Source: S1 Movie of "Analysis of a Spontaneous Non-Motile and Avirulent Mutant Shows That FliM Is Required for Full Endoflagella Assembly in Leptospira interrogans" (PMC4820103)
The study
The authors compare three L. interrogans serogroup Australis strains: 702, a dog isolate with a one-nucleotide deletion in fliM, a gene annotated as encoding a flagellar motor switch protein; 733, a closely related dog isolate used as wild type; and 702 complemented with a plasmid-borne fliM. They examine cell shape, movement, periplasmic flagella and virulence in hamsters.

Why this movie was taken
It is part of the basic description of how the strains look and move. The published caption names no strain; from the text and the order of the movies this is most likely strain 702. Live mid-log cells are filmed by dark-field microscopy, so they appear bright on black; there is no fluorescent marker. Single panel, scale bar 10 µm. The paper filmed cells with or without 1% methylcellulose; which applies here, the magnification and the frame interval are not stated for this movie.

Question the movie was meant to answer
What shape are the cells and their ends, and how, if at all, do individual cells move?

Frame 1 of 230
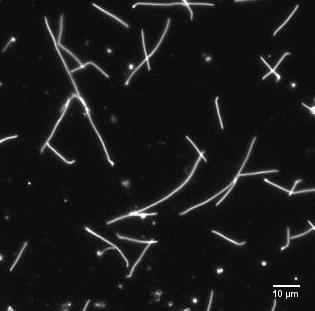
These are live *Leptospira interrogans*, thin spirochetes whose motility machinery lies inside the cell envelope. In wild-type leptospires, one periplasmic flagellum is anchored near each pole, between the outer membrane and the peptidoglycan cylinder. The coiled filaments bend the cell ends into hooks or spirals, and their rotation makes the ends gyrate and the helical body roll; asymmetric ends (spiral leading, hook trailing) drive translation. FliM belongs to the motor's cytoplasmic C-ring, which takes part in generating torque, switching direction and, in other bacteria, exporting and assembling the flagellum. If this is strain 702, as seems likely, the movie tests what its frameshifted fliM does to end shape and movement.

At the start, most cell bodies are straight or gently bowed and many end bluntly, without the regular hooks and spirals expected of active leptospires. Some do have a short kink or bend at one tip, so end curvature is not wholly absent. Many cells span about 10–20 µm, but some continuous threads reach roughly 45–60 µm, probably unseparated chains or cells aligned end to end. Several cells cross or touch, perhaps adhering. Straight ends suggest missing or ineffective flagella, but one frame cannot show whether the motors turn; the body's fine helix is not resolved here.

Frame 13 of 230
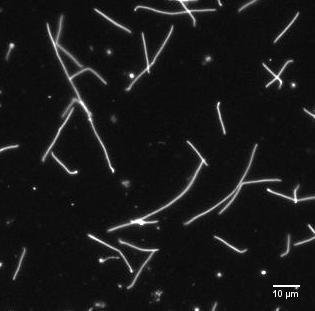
The cells are being carried passively rather than swimming. Over these 12 frames nearly all of them shift about 2-4 µm in the same direction, whichever way their long axes point, and many slide broadside. A swimming leptospire would travel along its own axis. Some specks, probably stuck to the glass, stay put while other free particles travel with the cells, so this is fluid flow and not stage movement.

Small individual changes, such as a slight tilt of one short rod and a gentle bow in a long thread, fit Brownian rotation and flexing. Bent tips mostly keep their form, and no end visibly gyrates or converts between hook and spiral. This weakens the case for torque-producing motors, but cannot tell absent flagella from stalled ones, and very fast rotation could be missed.

Several touching cells now have gaps between them, including two that looked like one continuous arm, so some of the earlier apparent chains and contacts were just overlaps or loose associations.

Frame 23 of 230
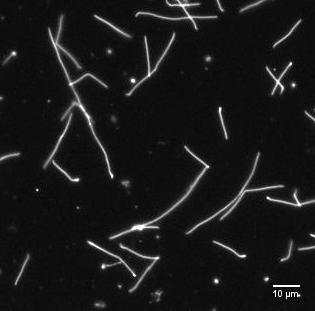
The cells still drift with the flow instead of swimming. Over these 10 frames most move about 2-3 µm the same way, including cells lying nearly crosswise to the drift, and none makes net progress along its own axis beyond that. One kinked cell beside the long upper thread barely moves, so it is probably stuck to the glass. The bent cell that touched it drifts away, another apparent junction that was only contact.

Contacts that last can slip: a short cell that overhung the end of a long curved thread now meets it tip to tip, having tilted and lagged slightly, which flow and Brownian rotation can explain.

End bends mostly persist, and a cell drifting into view has a clear hook, so some cells can curve an end. In the crossed pair, one cell turns about 15° and its bent tip now looks straight. It may simply have rolled so the bend is seen edge-on; a brief motor-driven change cannot be excluded, but no sustained gyration is visible.

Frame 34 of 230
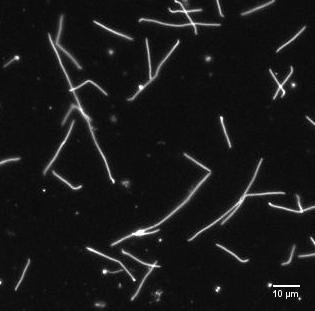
The cells are still carried by flow, and what changes is how neighbours touch: nearly all shift another 2 µm or so the same way, without swimming along their own axes, while the stuck kinked cell holds its place as the long thread slides past it. Two cells that met tip to tip in a V now cross near their ends after one rotated by under 10° and slid over the other. A short side cell pivots about the bright clump on the long curved thread, so that contact probably is a loose, hinge-like attachment or an entanglement.

The crossed-pair cell whose tip had looked straight shows its bend again, and a hooked cell at lower left now shows its end more sharply curved. Both fit fixed bends seen from changing angles as cells roll passively, supporting the earlier reading. Slow or intermittent motor turning is not excluded, but there is no sustained gyration or resulting propulsion.

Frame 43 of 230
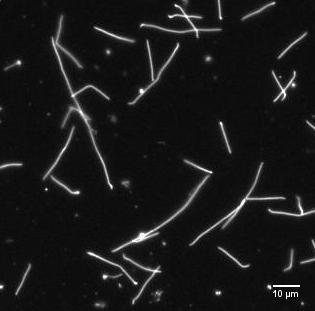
The cells still drift passively, with most carried another 1.5–2 µm the same way and none advancing along its own axis. The stuck kinked cell stays put while the long thread slides on, its trailing tip now almost level with the kink.

The hooked cell below the long thread gives the best evidence on end shape. Its hook shortens in projection while the tip brightens, as expected if a fixed curve rolls to point partly along the viewing axis. Another bent cell, near the scale bar, turns by about 10° with its bend intact. Both behave more like stiff, already curved bodies than ends being reshaped by motors, although slow turning by a motor could look similar.

At the clump on the curved thread, the side cell swings nearly parallel and then out again, a reversal that fits Brownian jostling at a loose contact. A round bead now separates from the cell outlines, so the clump includes a distinct particle or rounded body. At the thread's other end, the tip-to-tip neighbour tilts and a narrow gap opens, so those cells were not joined.

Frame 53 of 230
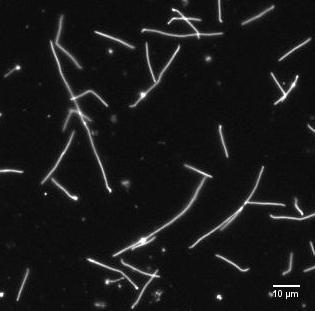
The cells are still being carried passively, most of them another 1–2 µm the same way, and what moves beyond that is jostling at contacts. At the bead on the curved thread, the side cell tilts across the thread, with one end on each side, then swings back to lie alongside it. This back-and-forth rocking fits Brownian motion about a loose pivot better than a motor-driven end, which would probably keep gyrating. At the thread's far end the gap closes and the neighbour overhangs the thread's tip again, while the thread bows more strongly there, so these long bodies are flexible enough to bend under small forces.

The hooked cell below the long thread now looks almost straight with a bright tip, as a fixed hook would when it rolls further toward the viewing axis. At the upper right, a crossing cell's bent tip no longer projects past its partner, probably for a similar reason or because it slid. Slow motor turning remains possible, but no cell propels itself.

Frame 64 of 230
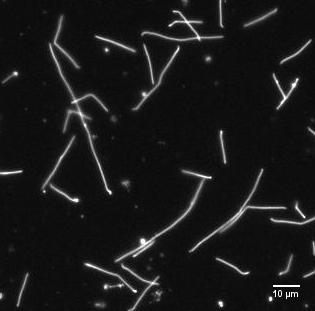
The cells are still carried passively, and the bead by the long curved thread turns out not to be a hinge. The thread and its side cell drift about 2 µm together while the bead stays nearly in place, leaving it beside the thread. My earlier description of pivoting at the bead should therefore be revised: the side cell, now almost parallel to the thread, is more likely held by loose contact or entanglement with the thread itself. In the V-shaped pair, the left cell's end also comes away from its neighbour, so that contact was reversible.

Several cells reorient modestly as they drift. The one across the thread's end turns about 10° while keeping contact. In the crossed pair, one cell's bent tip shows more clearly, and a bowed cell at the far left now looks straight, as passive rolling or slight flexing would produce. Slow motor turning remains possible, but no sustained gyration or self-propulsion appears.

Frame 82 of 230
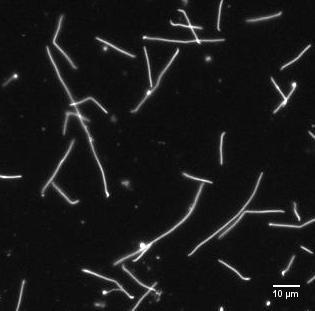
Drift still carries most cells about 1–1.5 µm the same way without self-propulsion, and bent ends now change view in both directions. The hook below the long thread, recently almost end-on, gradually reappears as its bright tip fades, and the central short cell gains a small hook. Meanwhile, the curved end of the long crosswise cell at the top shortens into a bright tip. In the crossed pair beside it, one bend shifts from one side of the body axis to the other. Largely fixed curves on passively rolling cells explain all this, though slow motor-driven rolling could look similar. So some cells that look straight may have hidden hooks, and a single view undercounts bent ends.

The bead by the curved thread touches it again and travels with it, so it is not firmly stuck to the glass, and my case against its being an attachment point weakens. At the branched thread, a widening gap suggests a separate, kinked cell lying alongside, not true branching.

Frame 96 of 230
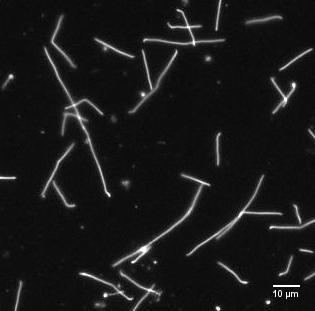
Passive rolling keeps exposing bends that were hidden, and no cell swims: the flow has nearly stalled, carrying most cells only about 0.5-1 µm. Three ends that had looked like bright tips now open into small hooks, on the lower end of the long thread, the long crosswise cell at the top and a short cell above the scale bar. This supports reading bright tips as curved ends seen end-on, and means more cells have hooked ends than first appeared. These hooks appear without any propulsion, so a curved end alone does not show a working motor, although slow motor-driven turning could still expose them.

The cell beside the hooked one, previously straight, now shows an angle well inside its body. Rolling of a fixed kink or flexing at a weak point, perhaps a division site, could explain it.

In the V-shaped pair, the bright spot moves off the right-hand cell, so it was a separate particle rather than a swelling. At the branched thread, the kinked cell settles back against its neighbour.

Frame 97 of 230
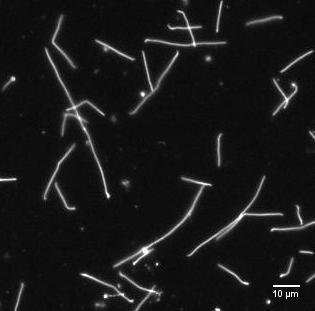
The cells are still carried passively, but the fluid suddenly jolts them. In one frame most shift about 0.5 µm together, nearly as far as over the previous 14 frames, and the sideways part of their drift reverses. The stuck kinked cell and several specks barely move, so the shift is in the fluid. Skipped time alone would not turn the drift, so the flow itself was probably disturbed. Cells lying in different directions step together, so this is not a burst of swimming.

In the crossing pair at the right, the bright spot at one tip stays where it was as the cell is carried off it. The spot is therefore a separate particle, and it had been covering a real curved end that now stands clear as a hook. The hook on the long thread's lower end shortens toward a bright tip, and the cell across the curved thread's end turns by less than 10° without losing contact. Largely fixed curves on rolling cells still explain these changes, but with the elapsed time uncertain, motor-driven turning cannot be ruled out from one frame.

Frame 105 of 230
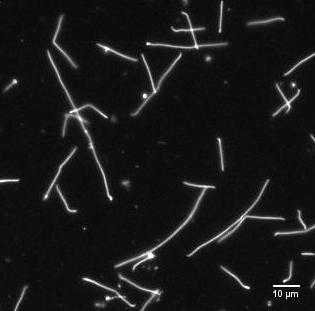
The cells remain passive, and the jolt in the fluid dies away: most are carried another 1-1.5 µm in the new direction, moving less with each frame, as expected of a disturbance in the flow and not of swimming. The central short cell turns about 10° and its small hook straightens into a slightly bright tip, while the small bent cell above the scale bar turns by a similar amount and keeps its bend. Rolling of fixed curves still explains both, although slow motor-driven turning could look similar.

In the crossing pair at the right, the cell moves farther from the stationary particle and keeps a curved end. So some bright tips are particles lying over an end, while others are curved ends seen end-on.

The bead by the curved thread shifts with its side cell and now sits at that cell's upper end, so it is probably attached there. At the branched thread, the gap widens again, supporting a separate kinked cell rather than branching.

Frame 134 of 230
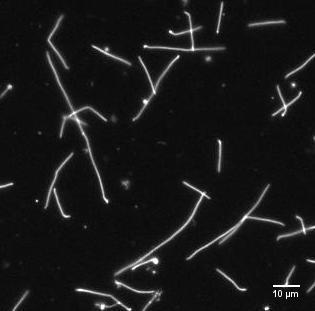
The cells remain passive, but the flow turns and becomes uneven: cells on the left are carried about 2 µm and increasingly sideways, while many on the right move 1 µm or less. Reorientation is now more obvious than travel. The cell across the curved thread's end swings gradually by about 20° while keeping contact, as a loosely touching rod would under flow and Brownian torque. The kinked cell beside the long thread also starts to turn: its bend and lower arm shift by about 1-1.5 µm while its upper tip stays in place, so it is probably held at that tip only.

The bead leaves the curved thread and ends up at the side cell's upper end, swinging clear with it while that cell's other end still meets the thread. This favours attachment to the side cell, though the bead briefly sat short of its tip. A bright speck also separates from the lower end of the angled cell beside the hooked one, another particle rather than a curved end.

A short cell at the right reveals a hook, which rolling of a fixed curve explains, without excluding slow motor turning. The end of the small bent cell passes behind the scale bar, so the loss of its hook from view says nothing about the cell.

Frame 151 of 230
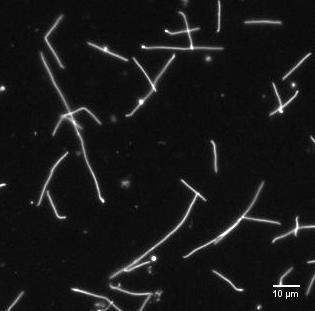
The cells remain passive, and the drift has now turned by roughly a right angle from its first course: most are carried 1-2 µm farther, and several turn where one part is held back. The kinked cell beside the long thread keeps its upper tip in place as the rest swings, so that tip is probably tethered to the glass. Two bent cells lie across the long thread and now overlap; the lower one swings its free arm by about 15°, as passive turning or flexing would allow.

End bends again change view in both directions. A hook appears on the V pair's right-hand cell, while the crossing cell at the right loses its hook as it turns about 20°. The small cell by the scale bar shows a bend again, although the bar hides its tip. Rolling of fixed curves still fits, without excluding slow motor turning.

The bead now lags as the side cell drifts, opening a small gap at its tip, so my case for firm attachment weakens. The V pair's bright spot travels with its cell, suggesting loose association.

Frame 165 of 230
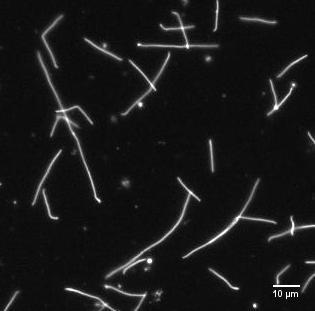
The cells remain passive, but continued drift separates bodies that had looked joined. Most are carried about 1-2.5 µm, slightly farther on the left than the right. Over the long thread, the end of the upper bent cell slides free of the lower one and projects past it again, so the two separately bent cells lying across the thread can once more be told apart. The kinked cell again swings while its upper tip stays put, supporting a tether there.

The side cell by the bead changes from straight to arched, while the angled cell beside the hooked one flattens and the central short cell loses its tip bend. Rolling or passive flexing suffices; slow motor turning is not excluded.

The V pair's cell drifts off its bright spot, weakening my case for association, while the right-hand crossing cell's tip reaches a nearly stationary particle.

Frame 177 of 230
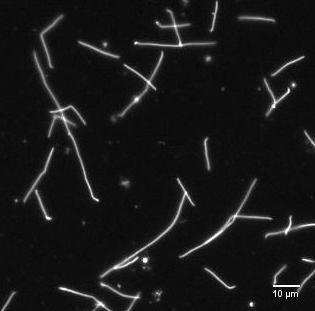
The cells remain passive, carried about 1-2.5 µm farther with the flow, while bends change view without propulsion. The clearest case is the angled cell beside the hooked one: its bow flattens, then an angle appears on the opposite side of the body axis and persists. A fixed kink rolling to face the other way would do this, although flexing at a weak point, or slow motor-driven rolling, could too. Next to it, the hook shortens into a brighter tip, while the central short cell regains its small hook.

The cell across the curved thread's end turns another 10-15° with its upper tip almost stationary, so that tip is probably caught on the glass while drift swings the rest.

Other contacts also shift. An eye-shaped gap opens at the branched thread, again favouring two cells lying together. The side cell settles against the curved thread while its former bead stays separate, further weakening the case for attachment.

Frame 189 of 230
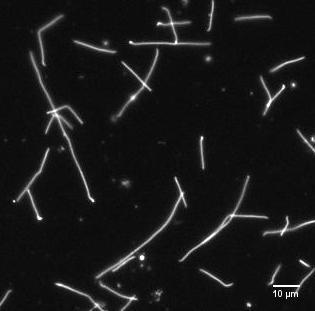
The cells remain passive, with most carried another 1-2.5 µm with the flow, while several turn as they go. The kinked cell beside the long thread again keeps its upper tip in place as its lower arm swings, and the cell across the curved thread's end turns about 10° with its upper tip moving least, supporting a tether or snag at each. The branched thread rotates too, but without a held end: its upper end sweeps nearly 3 µm with the drift while its lower tip shifts about 1.4 µm in another direction. Its eye-shaped gap widens, again favouring two cells lying together.

Three hooks shorten into bright tips, on the long thread's lower end, the central short cell and the short cell crossing at the top. The long thread's change is gradual, and none propels its cell, so passive rolling of fixed curves still suffices without excluding slow motor turning.

The hooked cell now touches the angled cell's side, showing how drift creates apparent branches. The side cell's lower end separates from the curved thread, so that contact too is loose.

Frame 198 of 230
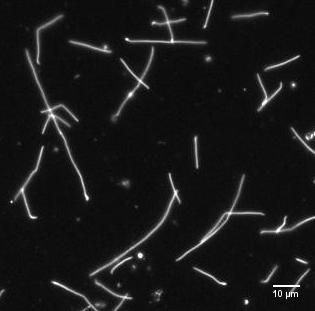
The cells remain passive, most carried another 1-2 µm with the flow, and this drift resolves the branched thread: its gap lengthens steadily, until a sharply kinked cell can be followed as a separate strand beside the longer one. This is the strongest evidence yet for two cells lying together, not branching.

The kinked cell by the upper long thread still pivots about a fixed tip. But the cell across the curved thread's end now moves bodily by over 2 µm, its upper tip included, so the snag I inferred there was temporary or never existed. The side cell lags, arches and separates further from the curved thread, fitting loose contact and a flexible or already curved body.

Hooks reappear on the hooked cell and above the scale bar, while those on the long thread and lower central cell flatten. The central short cell shows a bend, then straightens within a few frames. Rolling fixed curves still suffice; slow or brief motor turning is not excluded.

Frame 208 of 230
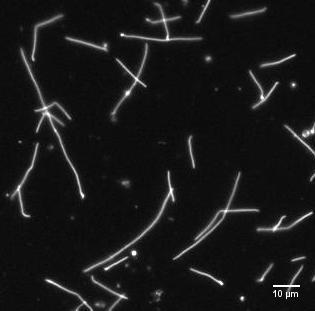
The cells remain passive, most carried another 1.5–2.5 µm with the flow, and the branched thread now gives direct proof of two cells. The kinked cell's lower end gradually peels off the longer strand and ends free beside it, so the two now only cross near the kink.

The very short rod above the scale bar turns steadily by about 30° through horizontal, more than its longer neighbours. Rotational diffusion falls steeply with length, so this fits Brownian turning, perhaps with some shear.

Bends again change view without propulsion. The side cell's arch flattens until it looks straight, favouring a curved body rolling over release from bending, although flexing remains possible. A bright tip on the short cell crossing at the top opens into a hook, and the central short cell's upper tip bends and this time stays bent. Slow motor turning is still not excluded. The kinked cell at upper left keeps pivoting about its held tip.

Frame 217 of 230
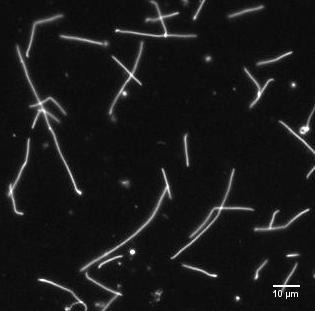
The cells remain passive, most carried another 1.5-2.5 µm with the flow, while curved bodies keep rocking into and out of view. The side cell's arch returns within a few frames, partly flattens, then strengthens, always bowed toward the curved thread. This back-and-forth fits Brownian rolling or flexing better than steady motor-driven rotation, which should eventually show the arch facing the other way, although fast turns between frames could be missed. The very short rod above the scale bar behaves the same way: it tilts to over 20° past horizontal, then turns back to within about 5° of it, as a randomly jostled body would.

Other ends change too: hooks open on the right-hand crossing pair and on the long thread's lower end, and the small cell beside the rod shows its bend on the opposite side of its axis. None gains propulsion.

The bowed cell below the long crosswise cell slides off its bright spot, which was therefore a particle, not a swelling. The kinked cell at upper left still pivots about its held tip.

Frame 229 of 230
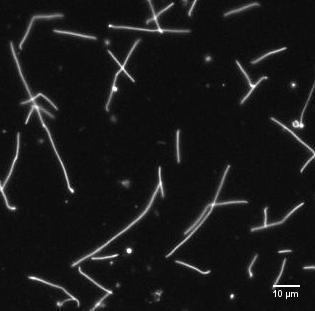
The cells are carried passively and faster: most drift another 2-4 µm with no swimming, while bends roll in and out of view. The side cell's arch weakens, returns, then flattens and finally bows slightly the opposite way, so my frame 217 argument that it always bows toward the curved thread no longer counts against motor-driven turning. The reversal is uneven, so Brownian rolling or flexing still fits best. In the upper crossing pair, the longer, bowed cell develops a mid-body kink, while a short cell at the right loses its hook as it turns upright; rolling of fixed curves could explain both.

The kinked cell at upper left again holds its upper tip while its lower arm swings, strengthening the case for a tether.

Across the movie, ends range from straight to hooked, and no cell shows sustained gyration or propulsion. That fits absent or ineffective flagellar motors, but imaging alone cannot separate missing flagella from stalled ones, or link this to fliM.

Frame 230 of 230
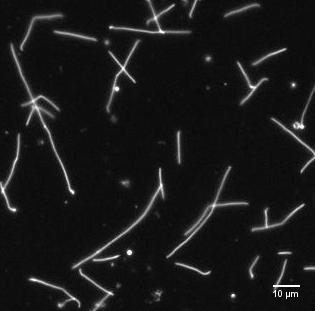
The cells are still carried passively, but the fluid abruptly reverses. In one frame most shift about 0.5 µm together, whatever their orientation, back against the drift of the preceding frames, which had carried them roughly 0.2-0.3 µm at a time. Several specks barely move, so this is fluid movement. Skipped time under the same flow could not send the cells backwards, so the flow was disturbed, as at frame 97. A step shared by cells of all orientations is not swimming.

The kinked cell at upper left keeps its upper tip nearly still, which supports a tether. In the upper crossing pair, the bright spot shifts slightly against the bowed cell beside it, fitting a loose particle. The hooked cell below the branched pair and the side cell's slight bow keep their form through this step, as fairly stiff curved bodies would.

This last frame adds no sign of propulsion or gyration, and leaves open whether flagella are missing or present but not turning.

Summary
Leptospires swim by rotating periplasmic flagella that curve and gyrate the cell ends. Here that conversion of motor torque into movement is not visible. From frame 1 to 230, cells of all orientations are carried together, although the drift changes course: it nearly stalls by frame 96, turns by about a right angle between frames 105 and 151, and at the end runs partly back against its first course. Bodies do not turn to lead along these paths, so flow rather than swimming moves them. At frames 97 and 230 the shared step is not only large but turns or reverses, and the first fades over several frames, so the fluid was disturbed. Smaller doubled steps in an unchanged direction (for example into frames 6, 17 and 226) fit dropped frames.

Hooks repeatedly open, shorten into bright tips and reappear (clearest in frames 43–96). Largely fixed curves on rolling cells explain this best, although some bright tips are particles (frame 97). A rod only about 5 µm long turns readily, then back again (frames 198–217), as Brownian rotation predicts. An apparent branch proves to be two cells (frames 189–208). The kinked cell at upper left keeps one tip in place throughout while its body swings. The frame interval is unknown, so I give no speeds.

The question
The movie largely answers this. Cells are mostly straight or gently bowed rods, with some long threads and mid-body kinks. Ends range from straight to hooked, and one view undercounts hooks because cells roll. No regular spiral-and-hook pair is evident. Individual cells drift, roll, flex and pivot, but none visibly swims or sustains gyration.

The paper's other two movies show that swimming would be seen. Cells there have strongly curved ends that change shape almost every frame. Relative to their neighbours they move mainly along their own axes (median 0.34 and 0.88 µm per frame, against 0.09 µm here) and tend to keep their direction from step to step, which cells here do not. Those cells are also shorter, about 10–11 µm against about 15 µm here. Their strains and frame intervals are not given either, so this contrast alone cannot assign the cause to fliM. Slow, brief or very fast motor turning is not excluded; normal end gyration is near 50 Hz (PMC8837006). Nor can missing flagella be told from stalled ones. In Leptospira, losing the flagella removes the end bends (PMC7225975), while an fcpB mutant with uncoiled flagella keeps only weak ones (PMC5953323), so the hooks here may mean some cells retain a filament, but that is a guess.

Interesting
1. *Tip tether and stable kink.* The upper-left cell turns roughly 80° about its tip, while its kink stays near 110–125° between arms of about 11–12 µm. Both bent cells across the long thread and the one beside the branched thread have similar kinks. This could mean polar adhesion and a rigid division site. The tether is well supported; the division site is a guess. Peptidoglycan labelling and cryo-electron tomography at kinks, with adhesion assays on coated glass, would test it.

2. *Persistent long threads.* Threads of about 41, 46 and 60 µm remain continuous throughout, so chance alignment is unlikely. They could be unseparated chains or filamentous cells, perhaps reflecting delayed separation or growth conditions; the longer typical cell here than in the other movies points the same way. I am moderately confident they are continuous. Membrane and DNA stains, and length counts across the three strains, would distinguish these.

3. *Lasting contacts.* The short cell at the curved thread's tip turns yet stays in contact or nearly so throughout, suggesting weak surface adhesion. Confidence is low, because shared flow or entanglement could also hold cells together. Controlled flow, dilution or optical tweezers could measure the binding.

